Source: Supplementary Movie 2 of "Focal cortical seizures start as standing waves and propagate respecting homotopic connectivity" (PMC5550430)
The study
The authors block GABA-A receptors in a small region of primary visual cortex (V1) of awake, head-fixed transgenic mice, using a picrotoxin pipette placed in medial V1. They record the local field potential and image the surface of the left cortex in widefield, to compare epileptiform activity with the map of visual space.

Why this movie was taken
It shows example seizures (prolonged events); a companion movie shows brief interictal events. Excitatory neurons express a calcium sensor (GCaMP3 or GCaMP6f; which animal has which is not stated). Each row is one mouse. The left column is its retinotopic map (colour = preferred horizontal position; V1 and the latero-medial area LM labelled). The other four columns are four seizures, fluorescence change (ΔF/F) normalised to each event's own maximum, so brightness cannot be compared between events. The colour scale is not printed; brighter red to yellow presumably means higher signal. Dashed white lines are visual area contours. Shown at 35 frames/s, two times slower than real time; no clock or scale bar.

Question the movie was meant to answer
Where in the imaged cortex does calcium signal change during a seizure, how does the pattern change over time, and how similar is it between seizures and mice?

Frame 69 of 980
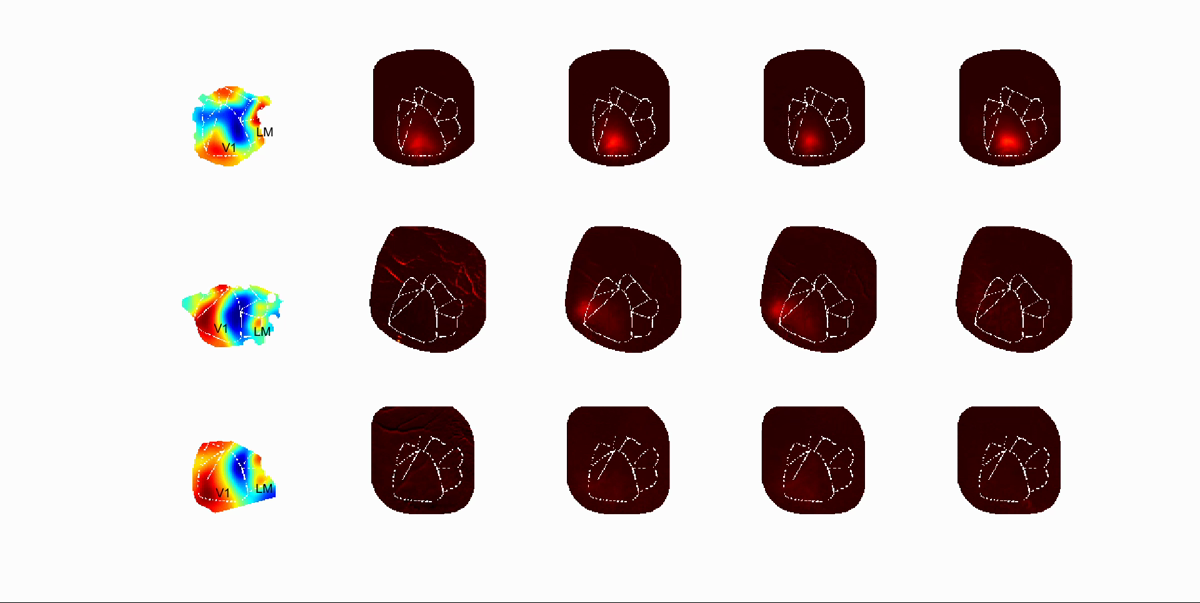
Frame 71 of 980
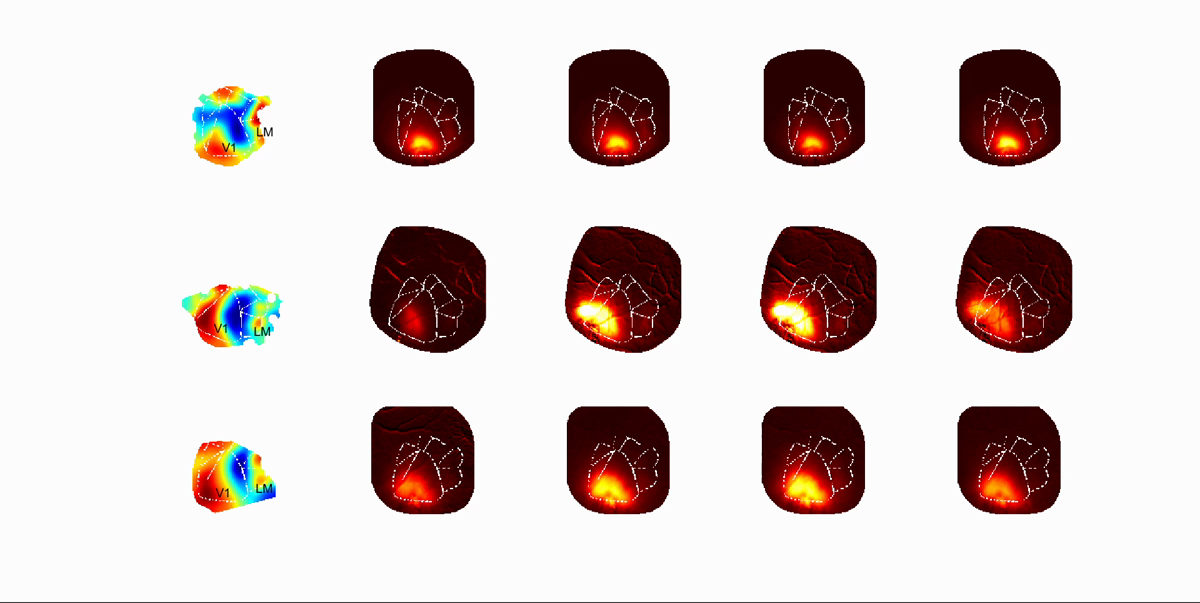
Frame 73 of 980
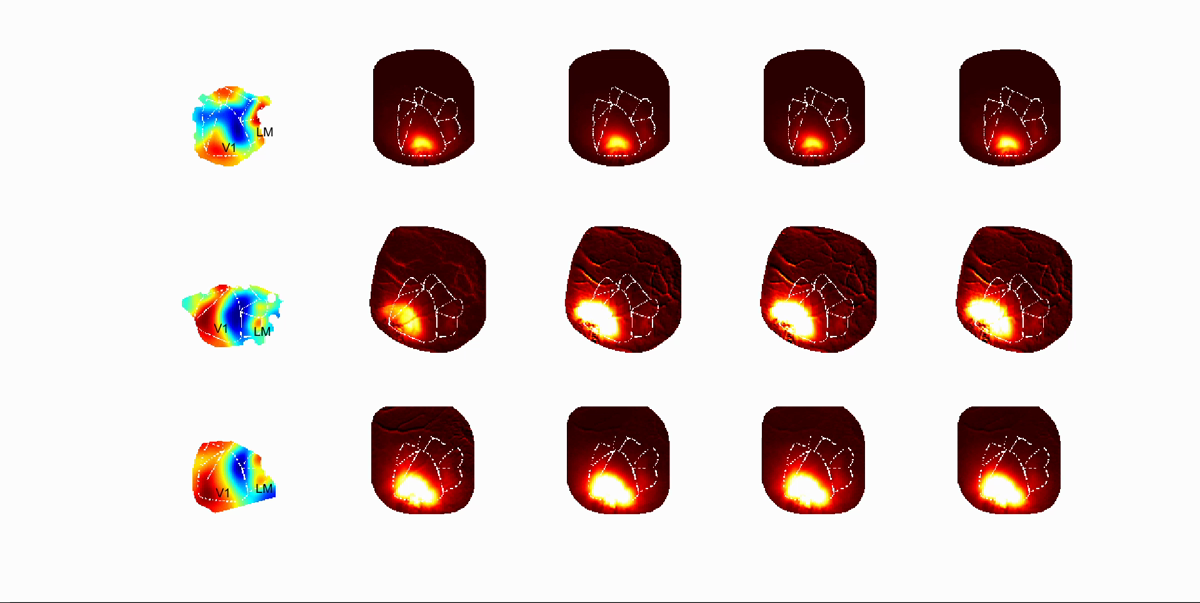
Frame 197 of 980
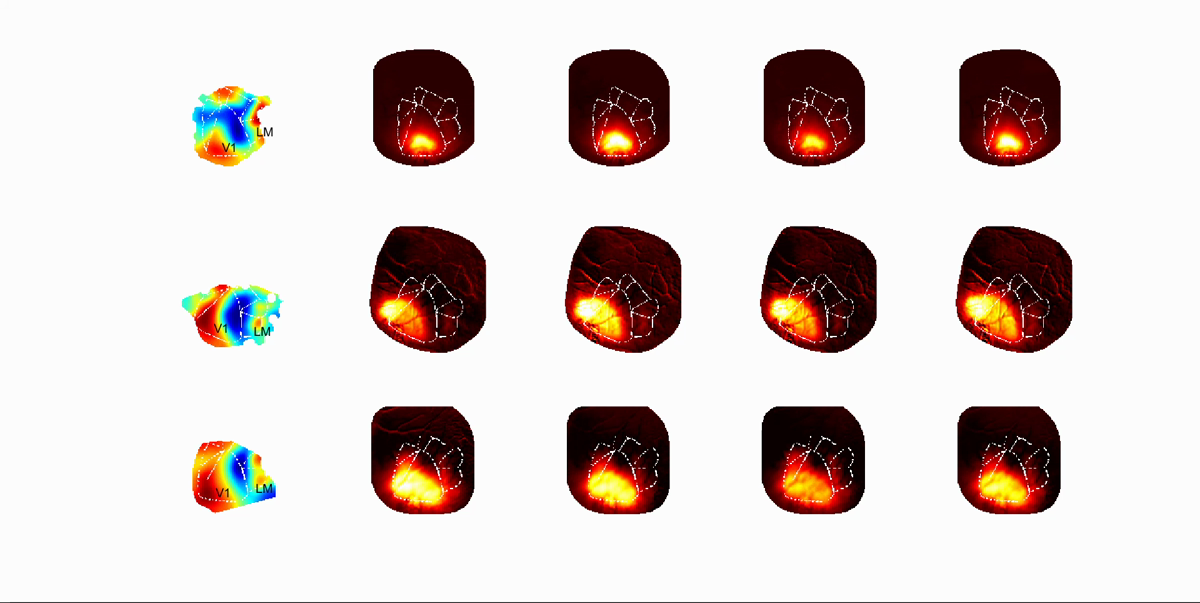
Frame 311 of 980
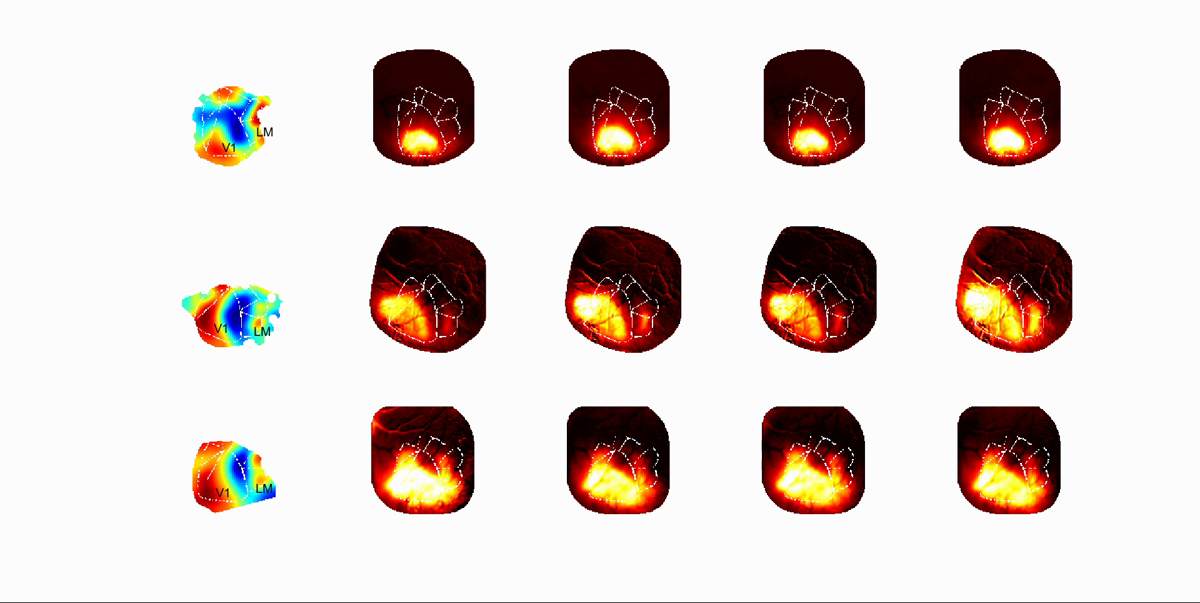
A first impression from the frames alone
Seizure jumps from V1 to a map-matched LM patch, and the strip between them fills seconds later, from its posterior end in the second mouse. Seen: LM brightens faintly with the first discharge (frames 71-73), becomes a separate bright patch by frames 311-385, and only then does the darker strip fill (event 4 by frame 385, events 1 and 3 by frame 499, event 2 by frame 633 in the second mouse). The LM patch lies where horizontal preference is closest to that of the focus; the strip prefers the opposite end. Established: V1 axons project to retinotopically matched LM. Inference: long-range excitatory drive sets where the second focus forms. Less expected is the posterior-first fill, which suggests local inhibition fails in a set order, perhaps following elevation or the closeness of the two active flanks.

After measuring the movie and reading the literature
Border strip fills last, nearest end first
In one mouse (4 of 4 seizures) a map-matched patch in a neighbouring visual area clearly lights up before the strip in between, as the authors already reported, and in all three mice (12 of 12 seizures) that strip fills from its back end, mostly because that end lies nearer the active core, though a further influence cannot be excluded.

The tests that would settle the cause, moving the pipette, mapping elevation and correcting for light scatter, cannot be run on this movie. What can be measured is where and when signal rises.

In mouse 2, in 4 of 4 seizures, a weak separate spot appears in area LM with the first discharge and grows into a second patch over seconds. Its preferred horizontal position is nearer that of the focus than the border strip's is. The strip between V1 and LM crosses threshold later than LM in 22 of 22 rows, by about 1-3 s. The other mice are less clear: in mouse 1 the delay is small and present in only 13-15 of 22 rows, and in mouse 3 the median delay is zero to two frames. Event 1 of mouse 2 fills anteriorly near frame 561, not by 499.

The jump to LM and the late border are the paper's own result. The text says so, Fig. 5c-e plots it, and Fig. 5f-g relates delay to cortical and retinotopic distance.

What I did not find stated is that the strip fills from its posterior end. This is seen in 12 of 12 seizures of three mice and in the one seizure of Movie 3, probably from one of the same mice.

The simplest reading is geometry plus the map. The core lies posterior, and in mouse 2 the gap to the strip is 9-13 pixels posteriorly against 18-22 anteriorly. Core distance and horizontal preference together describe 80-99% of the variance in arrival along the strip, and a model fitted outside the strip predicts the order with r 0.84-0.96 in 12 of 12 events.

Several measurements go against calling this complete. The same model underpredicts the size of the lag in 9 of 12 events. Whether position still matters depends on what else is in the model: a posterior advantage remains in 0 of 36 fits with core distance and preference, 35 of 36 with core distance alone, 33 of 36 with core and LM distances, and 17 of 36 with all three, including all 12 for mouse 2. These predictors rise together along one line, and core distance comes from the same recording. So a further factor in mouse 2, such as vertical map position or two fronts meeting, is not excluded.

An ordered failure of inhibition is untested, since only excitatory neurons carry the sensor and the authors leave that question open. That V1-LM axons carry the jump is inferred. Distances are in pixels, and the data are clipped and decoded from colour. I rate the main finding as already in the source paper and the strip order as a probable minor consequence of it.

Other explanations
1. Vertical map position (elevation) adds to the order. For: leftover posterior effect in mouse 2 (12/12 full-model fits) and underpredicted lag. Against: absent in mouse 3 (mixed sign) and in distance-plus-preference fits (0/36). No elevation map is given: cannot be run. About 12%.
2. V1 and LM fronts meeting, posterior end first. For: distance to core plus LM gives R2 0.83-0.92 in mouse 2. Against: in most such fits (33/36) a posterior effect remains. Overlaps with the best explanation. About 10% as a separate cause.
3. Ordered collapse of local inhibition. No measurement supports or excludes it: only excitatory neurons carry the sensor and the authors leave the question open. About 5%.
4. Scatter or display scaling. A point-spread correction needs raw data: cannot be run. Against: valley between V1 and LM in mouse 2, order survives own-maximum thresholds. In mouse 3 scatter or contiguous spread could account for the weak LM separation until about frame 240-397. About 3% for the order.
The decisive tests named by the first reader, moving the pipette and mapping elevation, cannot be run here.

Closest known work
PMC5550430 (source, main text opened): same data, same LM-before-border sequence and two-factor account. Left over: the end-to-end order of the strip, and in mouse 2 a lag larger than my off-strip two-factor fit predicts.
PMC11913739 (opened, keyword passages): excitability falls only close to the seizure wavefront; relevant to the inhibition idea, no retinotopic areas or strip order in what I read.
PMC6462485 (abstract opening only): interneurons restrain spread ahead of ictal wavefronts.
PMC11737237 (abstract opening only): widefield imaging of seizure spread through a known network.

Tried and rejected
Withdrawn from my first version: that no posterior advantage remains once distance and preference are included. It holds for that model (0/36 fits) but not for the others (35/36, 33/36, 17/36). Withdrawn: a late strip as a general feature of the three mice; it is clear in mouse 2, weak in mouse 1, not shown in mouse 3. Rejected: posterior-first as special to mouse 2 (12/12 events). Not usable: mouse-1 LM peak in a check (stuck at the box edge), redone; mouse-3 peaks there also lay at the box edge early on. The area-wide regressions of a check also left a posterior term in mouse 2 (4/4) and mouse 3 (4/4). Three literature searches found no paper on strip order; a limited search.

